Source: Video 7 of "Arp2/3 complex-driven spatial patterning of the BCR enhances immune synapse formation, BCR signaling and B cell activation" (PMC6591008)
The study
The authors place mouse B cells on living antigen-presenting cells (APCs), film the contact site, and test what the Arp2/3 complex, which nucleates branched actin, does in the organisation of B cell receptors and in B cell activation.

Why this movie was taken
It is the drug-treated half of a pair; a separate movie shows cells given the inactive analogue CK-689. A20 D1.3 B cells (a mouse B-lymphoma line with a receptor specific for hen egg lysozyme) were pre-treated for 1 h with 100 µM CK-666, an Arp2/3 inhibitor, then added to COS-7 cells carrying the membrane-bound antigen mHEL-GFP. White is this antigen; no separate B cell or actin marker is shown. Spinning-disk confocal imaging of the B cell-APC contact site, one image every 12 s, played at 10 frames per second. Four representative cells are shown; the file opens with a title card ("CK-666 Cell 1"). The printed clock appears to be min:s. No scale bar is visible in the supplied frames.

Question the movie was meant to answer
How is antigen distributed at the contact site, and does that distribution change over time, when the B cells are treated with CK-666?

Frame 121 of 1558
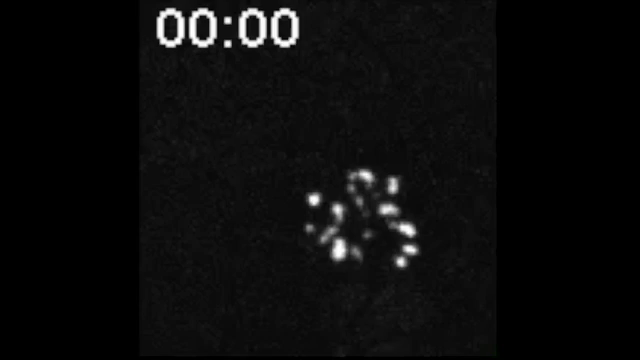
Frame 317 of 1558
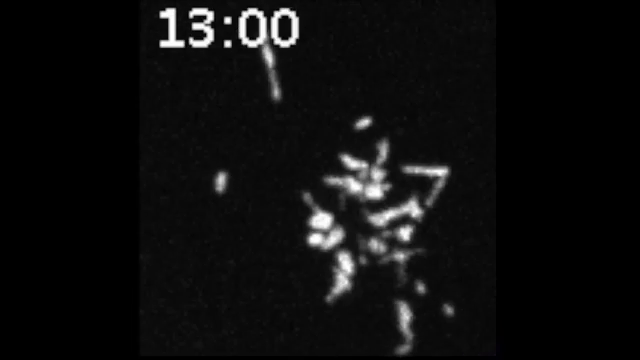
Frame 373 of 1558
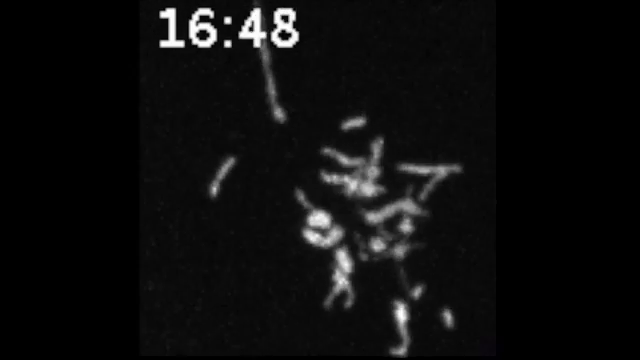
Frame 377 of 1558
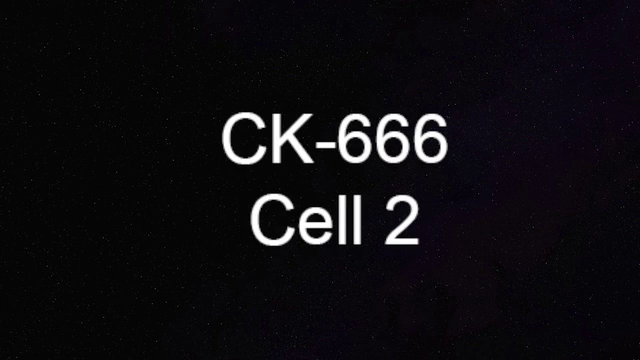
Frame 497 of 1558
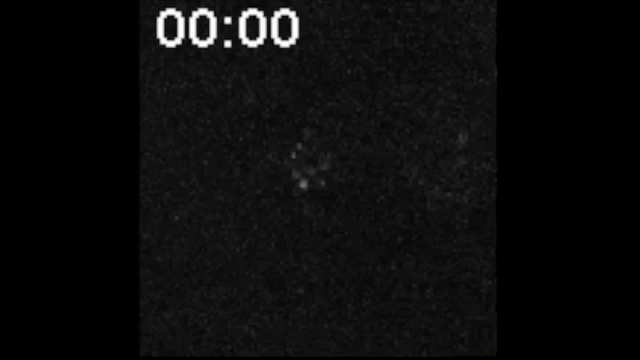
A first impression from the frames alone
Distant antigen streaks start as isolated dots and lengthen, with no visible antigen track to the synapse. Seen: two sites well outside the patch go from a dot or short rod at about 09:48 to streaks by 15:36. The longest seems to lengthen in both directions: one tip runs off the field and the other advances toward the patch, and it ends up roughly as long as the patch is wide. No antigen line joins these streaks to the patch. Known: B cell protrusions carry receptors, and CK-666 cells keep thin F-actin protrusions. Inference: if one protrusion were growing out from the synapse, antigen would be expected to fill in from the patch outward. Dot-first growth instead suggests that a membrane tube already lying over the APC touches at one point and zips down by receptor-antigen adhesion. This could be a way of gathering antigen that does not need branched actin. The streaks could also come from another cell or follow APC ridges.

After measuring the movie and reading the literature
Distant antigen streaks begin as isolated dots
In one of four drug-treated B cells shown, antigen far from the main contact appears as separate dots that lengthen into rods, and a companion movie with an actin marker suggests that thin B-cell protrusions come into contact far out first and reach the cell later, with or without the drug.

What could not be tested comes first. The CK-666 movie shows antigen only, so nothing in it tells whose membrane made a streak, whether a tube lay above the APC beforehand, or whether adhesion or actin drives growth.

What is seen: in 1 of 4 cells, antigen lights up well outside the patch. Both named sites start as dots (07:12 and 08:00) and become rods, with no antigen line to the patch. By eye about 5 of 7 outlying spots lengthen. The ends move in opposite directions, so drift is excluded. The upper-left streak does not simply zip inwards: it first advances outwards at about 1 um/min, its inner end moving away from the patch, and only after about 13 min does that end return at about 0.3 um/min. The left streak grows at both ends but lies almost tangential to the patch.

Video 11 has B-cell actin labelled under the same drug. Three isolated segments with B-cell actin and antigen appear away from the cell, and 2 of 3 later reach it. The right one's inner front moves from 39 to 83 px between frames 95 and 143, with antigen behind actin. Some of this is bodily shift, not extension: its far end also moves in later. Actin and antigen appear together in the left one, and antigen spots on the APC lay near both sites already. Thus outside-first contact is shown for two segments; that the Video 7 streaks are the same is inference, weaker for the tangential one, which may be another cell's.

In the CK-689 control (Video 10), one clear isolated rod joins the cell within about half a minute. The behaviour is therefore not a mode special to lost branched actin. Arp3 siRNA cells show thin remote lines in 2 of 4, dot-first unresolved; sampled antigen-only controls lacked long ones.

The source paper already states that filopodia gather distant antigen and are not retracted under CK-666. Fig 1B marks remote rod-like antigen in an untreated cell, Fig 5A shows a rod that joins later, and Fig 2 supplement 4H plots a remote spot of this very cell drifting outwards, under a legend calling the clusters largely static. APC actin bundles in Fig 2 supplement 3 leave guidance by the APC possible.

What remains new is the order: isolated first, joined later. It is a small detail of known filopodial antigen gathering, counted in few events. Passive zipping is possible but not favoured (15%).

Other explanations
1. Another B cell (about 20%; about 35% for L): L is tangential, U runs off-field, and 1 of 3 Video 11 segments enters at the field edge without being seen to join; against: 2 of 3 join the filmed cell.
2. Protrusion growing out along the APC with an antigen-poor shaft (about 15%): fits U's outward start, and Fig 2 supp 4H shows a remote spot of this cell moving outwards; against: in Video 11 the actin itself is isolated at first.
3. APC ridges or COS-7 actin as sole cause (about 8%): Fig 2 supp 3A shows long straight APC actin bundles and edge spikes, so guidance by them is possible; against: no rod before contact, and B-cell actin in 3 of 3 Video 11 segments. Not testable in Video 7.
4. Detached fragments or tracks (about 5%): both ends lengthening argues against.
5. Drift, focus or display (under 3%): ends move in opposite directions for tens of images.

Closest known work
Nearest: PMC6591008, the source (opened): remote antigen microclusters on filopodia, unretracted under CK-666, same cell plotted. Left as new: the order of growth (isolated first, joined later), described in no passage I read.
PMC8076898 and PMC8318000 (opened, selected passages): same group, protrusions scanning APCs; no outside-first growth in the passages returned.
Abstracts only: PMC6917489 (actin foci and linear filaments in B-cell synapses), PMC5478281 (axon shaft zippering by adhesion), PMC9455874 (passive versus protrusive zipper in phagocytic spreading), PMC6345628 and PMC4167701 (filopodial tip and shaft adhesions). Searches; a limited search.

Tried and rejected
U's outer tip cannot be tracked inside the clock text. Absolute intensity rejected because of saturation. CK-666 specificity rejected: also in CK-689. Video 5 lines not counted as dot-first. Steady zipping of U towards the patch rejected: inner end first moves away. Pure inward extension in Video 11 rejected: part of it is translation. A final automated count of remote components and of Video 11 segments failed with a script error, so the 7-spot count is by eye.

